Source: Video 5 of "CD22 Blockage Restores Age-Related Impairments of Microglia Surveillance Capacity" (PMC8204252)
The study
The authors use two-photon microscopy of GFP-labelled mouse microglia, mainly in acutely prepared brain slices, to measure the shape and process movement of these cells, and test how age and an antibody that blocks the surface receptor CD22 affect them.

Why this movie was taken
It is part of setting up the imaging method, as the living-brain counterpart to recordings in slices. Microglia of a CX3CR1-GFP reporter mouse are filmed under anaesthesia through a cranial window over the left parietal region, right after surgery. No drug or antibody test treatment is mentioned for this movie. Single greyscale panel, labelled 'in vivo'; white is GFP in microglia (cell bodies and processes). According to the methods, cells lie at least 50 µm deep, stacks span about 30 µm above and below, and time-lapses are made as maximum projections aligned in x and y. The printed clock runs from 0 to 33 min over 12 frames, so about 3 min apart. Scale bar 20 µm. The animal's age is not stated for this movie.

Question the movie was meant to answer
What do microglia and their processes look like in the living brain, and how, if at all, do they change over about half an hour?

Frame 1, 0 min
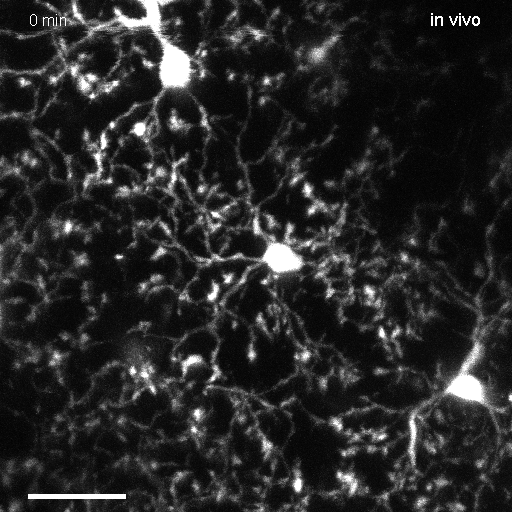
Microglia, the brain's resident macrophages, are at work here in the cortex of a living, anaesthetised mouse, with GFP made from the CX3CR1 locus filling each cell from soma to fine process tips. Each cell keeps a small, fairly fixed cell body and sends out branching processes. In earlier in vivo work these tips extend and retract within minutes by remodelling actin, sampling synapses, vessels and debris, while purinergic signals such as ATP acting on P2Y12 draw them toward damage. The movie asks how much of this surveillance occurs over half an hour in intact tissue, as a reference for slices.

At the start the cells look ramified and surveillant. Three compact somata, roughly 7–8 µm across, sit about 45 µm apart, consistent with microglia tiling the tissue into separate territories; a small, dim body with its own process is probably a fourth cell at the edge of the imaged depth. The central cell sends slender primary processes in several directions, which divide into a fine arbor; the other two have thicker main trunks. Many bright tufts and knobs are probably process endings, some from cells whose bodies lie outside the stack, and the dark gaps probably hold unlabelled neurons, other glia and vessels. No cell is amoeboid and the arbors do not converge on one site, so no focal injury response shows. The abundant knobs still call for caution: in other work microglia form bulbous tips when extracellular ATP rises and P2Y12 is engaged (PMC7982483), so recent surgery could have raised the local signal without leaving a focus.

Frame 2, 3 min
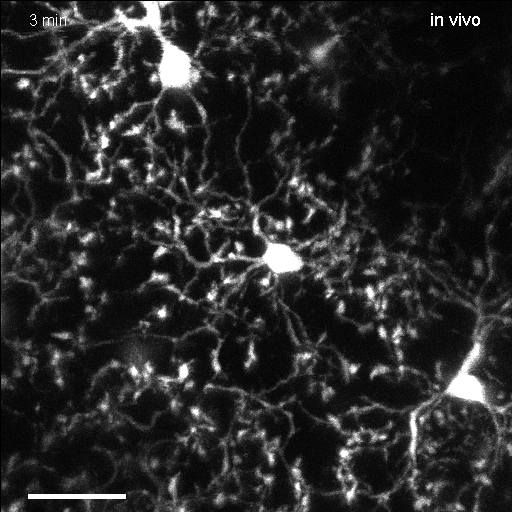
The microglia remodel their fine endings while the scaffold that carries them holds still. Over three minutes all three somata and their main trunks stay in place, yet many terminal knobs and twigs are rearranged, which argues against drift as the main cause. Left of the central cell, a secondary branch now ends in a thicker, bulbous tip where there had been a looser arc with scattered knobs. Below it, a broad curved ending about 4–5 µm wide is replaced by a compact knob, probably the same tip retracting or reshaping. Small twigs and knobs beside the soma also change, with gains and losses in the same arbor.

Underneath, actin turnover probably drives the tips while microtubules stabilise the trunks, so each cell can resample its territory without migrating. The changes have no common direction, fitting baseline surveillance rather than attraction to an injury. In a projection, some apparent losses could be tips crossing or leaving the imaged depth.

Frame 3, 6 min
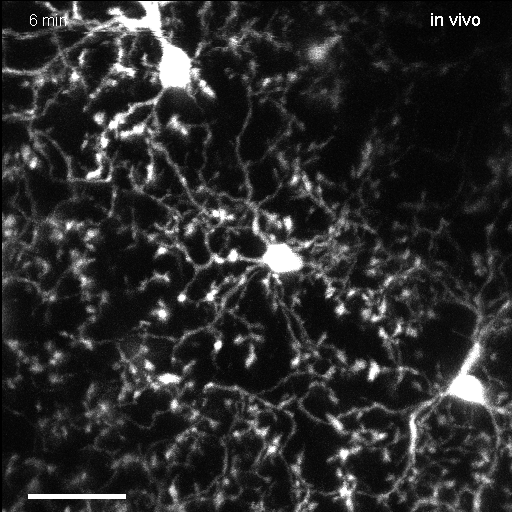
The microglia now appear to rearrange whole twigs as well as tips, while their somata and main trunks stay put. Below the upper cell, a continuous thin branch about 15 µm long runs toward the central cell's arbor, where only fragments showed before. New growth alone would need about 5 µm/min, faster than the 1–2 µm/min typical of microglial tips in vivo, so part of it probably already existed and moved into the imaged depth. Likewise, a slender process on the same cell has lost its stretch nearest the soma while its far part persists, which suggests a segment left the imaged depth rather than true retraction.

Tip shortening is clearer below the central cell, where an elongated ending has condensed into a knob about 4–5 µm back along its branch, as expected if actin disassembles and the cytoplasm gathers at the tip. Gains and losses still lack a shared target, supporting baseline surveillance.

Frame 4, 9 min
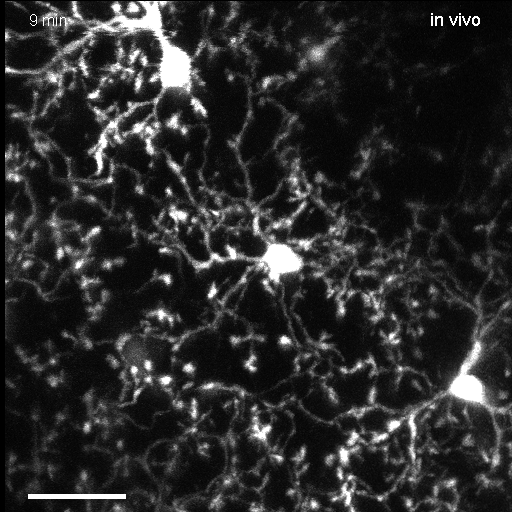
The central microglial cell now gives the clearest sign of retraction so far. A side twig on its left-hand branch, which ended in a small knob at 6 min, is gone while the parent branch stays in place. About 6–7 µm lost in three minutes means roughly 2 µm/min, plausible for actin-driven withdrawal, though the tip could have left the imaged depth. Gains accompany losses: short twigs now crowd the space left of the upper soma, and the lower-right cell shows a brighter, knobbed branch beside its trunk.

The thin branch described at 6 min is now broken near the upper cell while its far part persists, so it may belong to the central arbor and only overlap in projection. Lower left, several knobs lie along a faint rounded body about 9 µm wide, which has been there since the start. Neurons do not make GFP in this reporter, so it is more probably a microglial soma lying mostly outside the imaged depth, with the knobs on its own or neighbouring processes; an autofluorescent neuron is less likely. The somata remain fixed and no shared target emerges.

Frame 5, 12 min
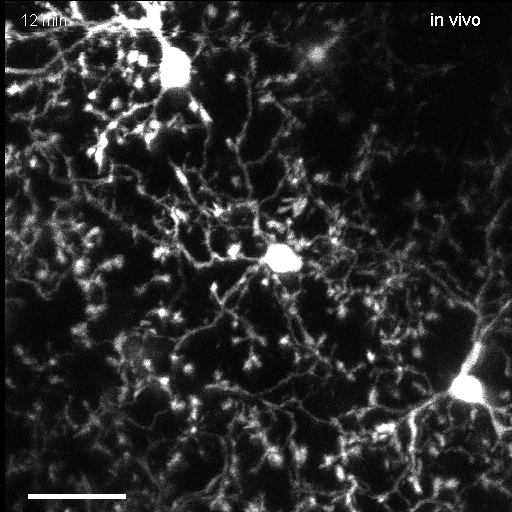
The microglia are now gathering several fine twigs into rounded endings, most clearly left of the upper soma, where the ragged twigs of 9 min have largely given way to separate knobs 2–3 µm wide. The central cell does the same on its left-hand branch, where a short pointed twig has become a round bulb at nearly the same place. Local actin remodelling probably draws cytoplasm into these bulbs, which could be pausing or retracting tips, although a tip turning along the depth axis would also look round.

Just above the central soma, a branch about 7 µm long has broken into fragments. To the left, a faint diagonal process roughly 20 µm long now reaches the central arbor, too much for growth in three minutes, so existing branches probably shifted into view.

The thin branch between the upper and central cells has come clear of the upper cell. Its free end now swells into a club, and a dark gap of about 5 µm separates it from the upper cell's twigs, while the lower end still runs into the central arbor. This supports the 9 min suggestion that it belongs to the central cell. The upper cell's own slender process has meanwhile regained the stretch next to its soma. Somata and main trunks remain fixed.

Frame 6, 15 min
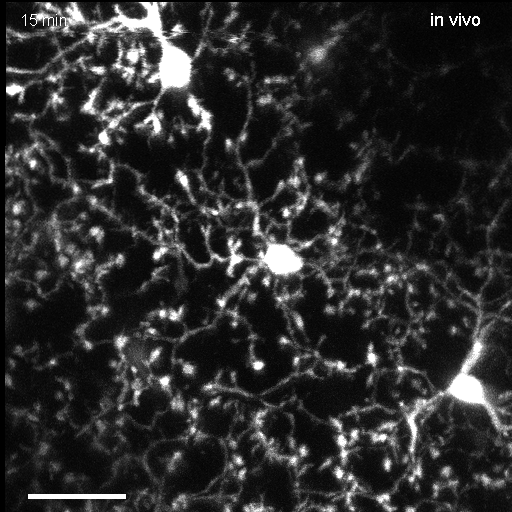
The microglia both withdraw endings and unfold them within the same three minutes. The upper cell's lower-left branch, which reached into a thick, ragged ending, now stops at a round bulb roughly 5 µm nearer its soma. That is about 1.5–2 µm/min, within the usual range for actin-driven retraction. Below the central cell, a cluster of short twigs has likewise given way to a single knob.

The reverse happens on the central cell's left-hand branch, where the bulb of 12 min is now a spray of short twigs at the same place. This suggests that at least some bulbs are temporary states holding cytoplasm and membrane for renewed sprouting, probably through local actin assembly, rather than the end of a withdrawal. A tip turning in depth could still mimic either change.

The central cell's thin process shows another use of a swollen end. It loses a fine thread about 2 µm long beyond its club, which grows blunter and hardly moves, so the process facing the upper cell seems to gather material at its tip before giving ground. All three somata persist, and neighbouring endings change in opposite senses, so nothing points to a common attractant.

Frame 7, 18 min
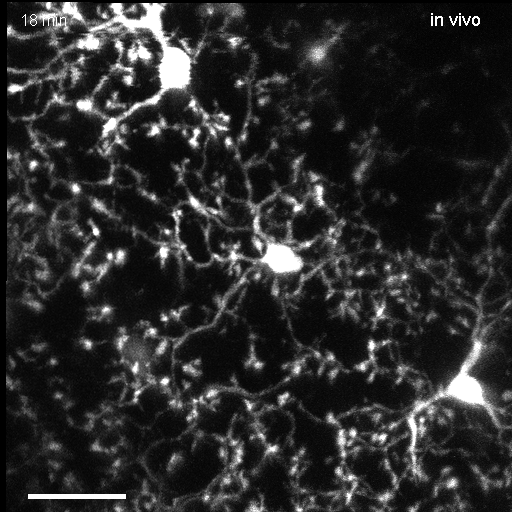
The central microglial cell now pulls in the thin process that had reached toward the upper cell. Its clubbed tip lies about 5 µm closer along the same line, close to 1.7 µm/min, a speed that fits actin-driven retraction; the process behind the club keeps its course into the central arbor. A fine fork stands where the club had been. It could be a thread left behind, or a twig of the upper cell's slender process that the club had hidden.

Elsewhere the cells reopen several bulbs, which strengthens the idea that a bulb can be a reversible state. The single knob below the central cell has become a short fork with knobbed ends. The upper cell does likewise: a thick ending beneath its soma now splays into short twigs. Its lower-left branch is thicker and straighter, with twigs beyond the bright node, so the retraction I described at 15 min was at most a brief pullback.

Loss continues nearby, where a long branch toward the central arbor has developed a gap, by withdrawal or a shift in depth. At the edge of the field, above and beside the upper soma, a faint body about 8 µm wide has come partly into view. The somata stay fixed, and the new twigs share no direction.

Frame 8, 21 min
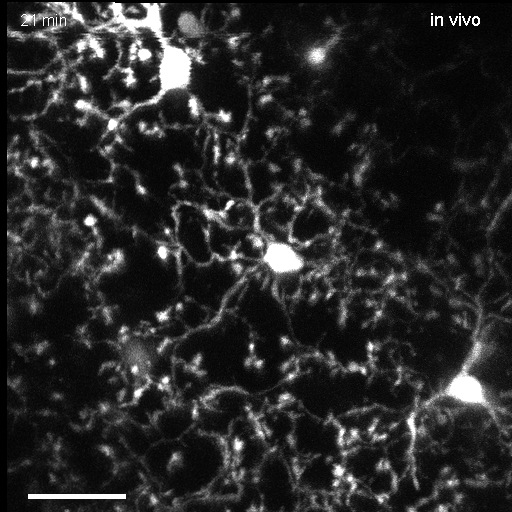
The central microglial cell keeps drawing in the process that faced the upper cell. Its swollen tip lies about 4 µm nearer the central arbor than at 18 min, roughly 1.3 µm/min, on the same path and after a similar step in the interval before. This makes a sustained withdrawal of the tip more likely than a passing shift in depth: actin is probably dismantled at the end while membrane and cytoplasm collect in the swelling. The fine fork is left behind in fragments, so it more probably belongs to another process.

Other endings change shape nearly in place. Beneath the upper soma, the splayed twigs have drawn into compact clubs, while the forked ending below the central cell keeps its two knobs. The upper cell's lower-left side branch, which seemed to join a neighbouring process, now ends in a club with a gap of about 4 µm, so that apparent link was probably a brief contact or an overlap.

A faint rounded body about 5 µm wide now lies beside the upper soma, about 8 µm from where one showed at the field edge at 18 min. It could be a GFP-positive monocyte moving in a vessel, two different cells, or a cell shifted into depth. Resident somata stay fixed, and the tips do not converge.

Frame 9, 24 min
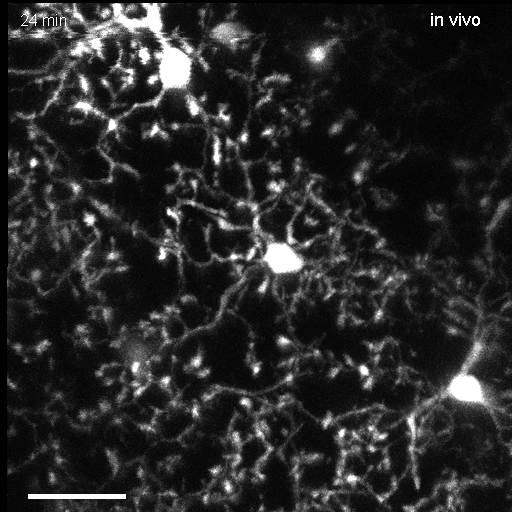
The central microglial cell goes on withdrawing one process while sprouting from its neighbour. The swollen tip I followed at 21 min persists and lies about 3.5 µm nearer the main trunk above the soma, near 1.2 µm/min. It has now come clear of the bent process on the left-hand branch that it had overlapped, so the two ends lie side by side, about 2.5 µm apart. On that bent process a knobbed twig about 4 µm long stands where there was none, roughly 1.3 µm/min and fast enough for actin-driven growth. Retraction and growth can thus proceed a few micrometres apart, which points to local control of each tip. The same arbor also loses contact: a side process that met this branch now ends freely 2–3 µm away, so the closed loop was probably a touch or overlap.

In the upper cell, a curved club beneath the soma has become a pronged tuft, while the lower-left side branch has lost its terminal club and ends about 3 µm shorter, by withdrawal or a shift in depth.

The faint rounded body beside the upper soma now appears about 8 µm farther away and elongated. That is about 2.7 µm/min if it is one cell, slower than the roughly 10 µm/min of patrolling monocytes in healthy vessels of other organs (PMC8485030), and it reverses the previous step. It could instead be a different cell, and scan motion may have stretched its outline. The resident somata stay fixed, without shared tip direction.

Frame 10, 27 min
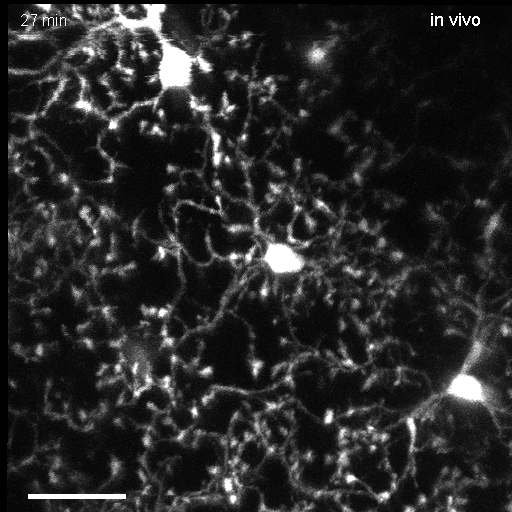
The microglia swap one short probe for another on the same standing branch. On the bent process of the central cell's left-hand branch, the knobbed twig that appeared by 24 min has shrunk to a stub, while a similar twig about 3 µm long now stands roughly 5 µm farther along, close to the free end. Local actin assembly and disassembly probably let one shaft test successive spots without moving itself. Beside it the central cell's withdrawing process is down to a club a few micrometres long, its swollen centre another 2–2.5 µm nearer the trunk, about 0.8 µm/min. The upper cell's lower-left side branch also thins and shortens by about 2–3 µm, near 1 µm/min, so its withdrawal continues.

Larger changes are less certain. The diagonal process reaching the central arbor has lost much of its outer length, leaving a curved remnant; this is fast for retraction, so movement out of the imaged depth probably contributes. Meanwhile, a thick, bright segment that had stood alone now joins the upper cell below its soma, and a beaded thread leads from it toward the new twig on the bent process.

The faint rounded body near the upper soma has gone, as a mobile or circulating cell might, though it could have left the imaged depth. Resident somata remain fixed, still without a shared target.

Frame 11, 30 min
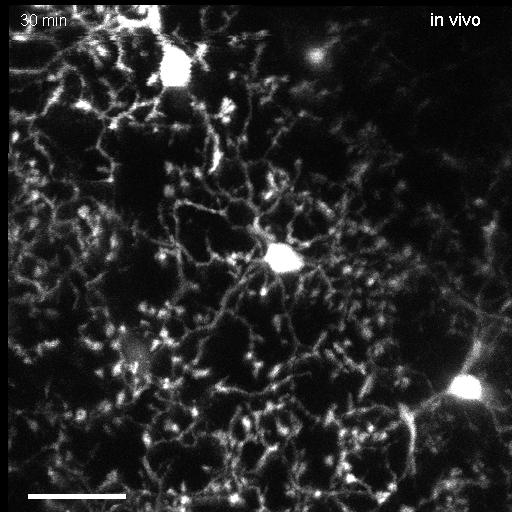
The central microglial cell completes the withdrawal of the process that once faced the upper cell. The club left at 27 min has all but vanished, leaving a faint trace beside the trunk, so a last 4–5 µm was probably absorbed at about 1.5 µm/min. Since 12 min the tip had come back about 15 µm by 27 min, averaging 1 µm/min. This is retrieval of a long branch, unlike the small tip changes around it; its membrane and cytoplasm presumably return to the arbor, although the movie cannot show where they go.

The gap between the neighbours widens from both sides. The bead and the short spur that bridged the upper cell and the bent process are gone, leaving about 8 µm clear, so that bridge was a brief contact or an overlap. The upper cell's thick segment does not retreat: it stays joined, and its tapered end reaches about 1–1.5 µm farther.

Nearer its soma, the same cell turns a trunk stub into a forked twig about 3–4 µm long, roughly 1 µm/min of growth, while the adjacent pronged tuft rounds into a lobed head. A club beside the central soma shrinks. Sprouting and withdrawal thus still coexist within one arbor, while somata and main trunks stay fixed, with no shared target.

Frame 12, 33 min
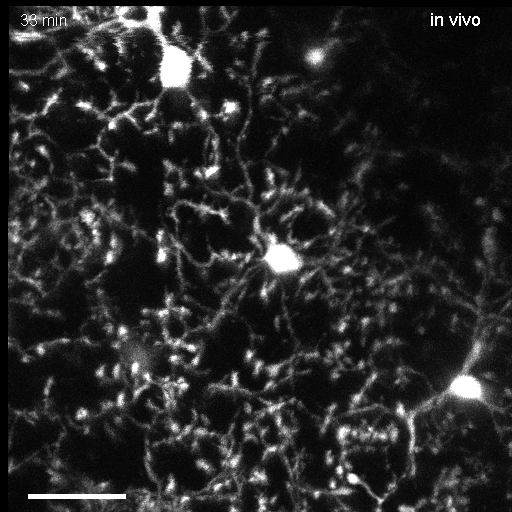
The microglia end the recording still resampling their territories. Below the central soma, the cell's long transverse process raises a new side twig about 3 µm tall, roughly 1 µm/min, while its swollen end thins, so cytoplasm may be redistributed as actin assembles nearby. A neighbouring branch loses its upturned tip, about 4 µm, by withdrawal or a shift in depth.

The upper cell's thick segment empties along its shaft, which falls to about half its earlier brightness, while its end rounds into a hooked club at about the same place; cytoplasm probably moves into the tip without the tip moving. The lobed head beside it condenses into a bulb. The bent process in the central arbor ends in a knobbed fork, with a gap of about 5 µm from the branch it seemed to join at 30 min, so that link was probably a contact or overlap.

Over 33 minutes all three somata and most main trunks stay in place while endings sprout, gather and withdraw without a shared target. This fits ongoing surveillance. Projected depth makes exact turnover uncertain, the more so because the lower-right cell's trunk has dimmed by about a third since 15 min while the small body at the far side has brightened, as a slow slip of the imaged depth would produce.

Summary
Microglia survey the brain with a stable scaffold that carries restless endings. In this anaesthetised mouse, three GFP-filled somata and most main trunks stay in place from 0 to 33 min, while roughly a quarter to two fifths of the area covered by fine processes is gained, and a similar share lost, in each 3-min step. Tips extend or withdraw at roughly 1–2 µm/min where they can be followed, probably through actin assembly and disassembly, while microtubules probably hold the trunks.

By 12 min several twigs have gathered into bulbs, and some sprout again by 15–18 min. The longest traceable event is a retraction: a process of the central cell that runs up to the upper cell at 6 min is free of it by 12 min, forms a club, and from 15 min comes back in steps of about 5, 4, 3.5 and 2.5 µm until only a faint trace remains at 30 min. Meanwhile, from 24 to 27 min, a neighbouring branch swaps one short side twig for another, and by 30 min the upper cell grows a forked twig. At 33 min gains and losses still coexist within single arbors. Without moving its body, each cell can thus recheck its surroundings, and no shared target suggests a local injury response.

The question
The living cells are ramified, with compact somata in separate territories, a few main trunks and fine, often knobbed arbors (0 min). Over half an hour the endings are extensively remodelled while the somata stay fixed: the fine processes cover about 16% of the neuropil in projection at 0 min, but by 33 min they have visited about 50%, and only about 40% of the area they first occupied is still covered.

The movie answers the question clearly for overall shape and the presence of process movement, but only partly for its rate and balance. Projection can confuse growth with a shift in depth, a slow slip of the imaged depth is likely, and 3-min sampling misses brief events. The actin explanation is not tested here; in the study's slice movie, cytochalasin B makes successive frames nearly alike. One field soon after surgery cannot establish a normal baseline or equivalence to slices.

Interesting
1. A bulb may have two fates. The central cell's left-hand branch goes from bulb to spray between 12 and 15 min, whereas the club on its long process leads a withdrawal of about 15 µm between 12 and 27 min. I am fairly sure of the withdrawal and moderately sure of the sprouting. Fast three-dimensional imaging with F-actin and membrane markers would test what decides.

2. The many bulbs may reflect surgery or anaesthesia. Knobs are about twice as dense here as in the study's untreated slice at 80 µm depth, though another slice before drug had as many. ATP acting through P2Y12 favours bulbous tips and noradrenaline suppresses them (PMC7982483). My confidence is low; an awake mouse with a long-healed window, with and without P2Y12 blockade, would test it.

3. Some endings stay put while others turn over. One knob on the faint rounded body at lower left keeps its place within about 1 µm from 18 to 33 min, a period in which only about one in six bright knobs remains bright. The body is probably an out-of-focus GFP cell, as neurons are unlabelled here, so I am unsure what the knob contacts. A neuronal label in three dimensions would show it.

4. A mobile CX3CR1-positive cell may have passed through. A faint body shows at the field edge near the upper soma at 18 min, lies about 8 µm away at 21 min, moves back a similar distance by 24 min and is gone by 27 min. My confidence is low. A vessel dye plus a CCR2-RFP reporter could help distinguish a monocyte from a depth shift; patrolling monocytes lack CCR2, so the vessel dye matters most.

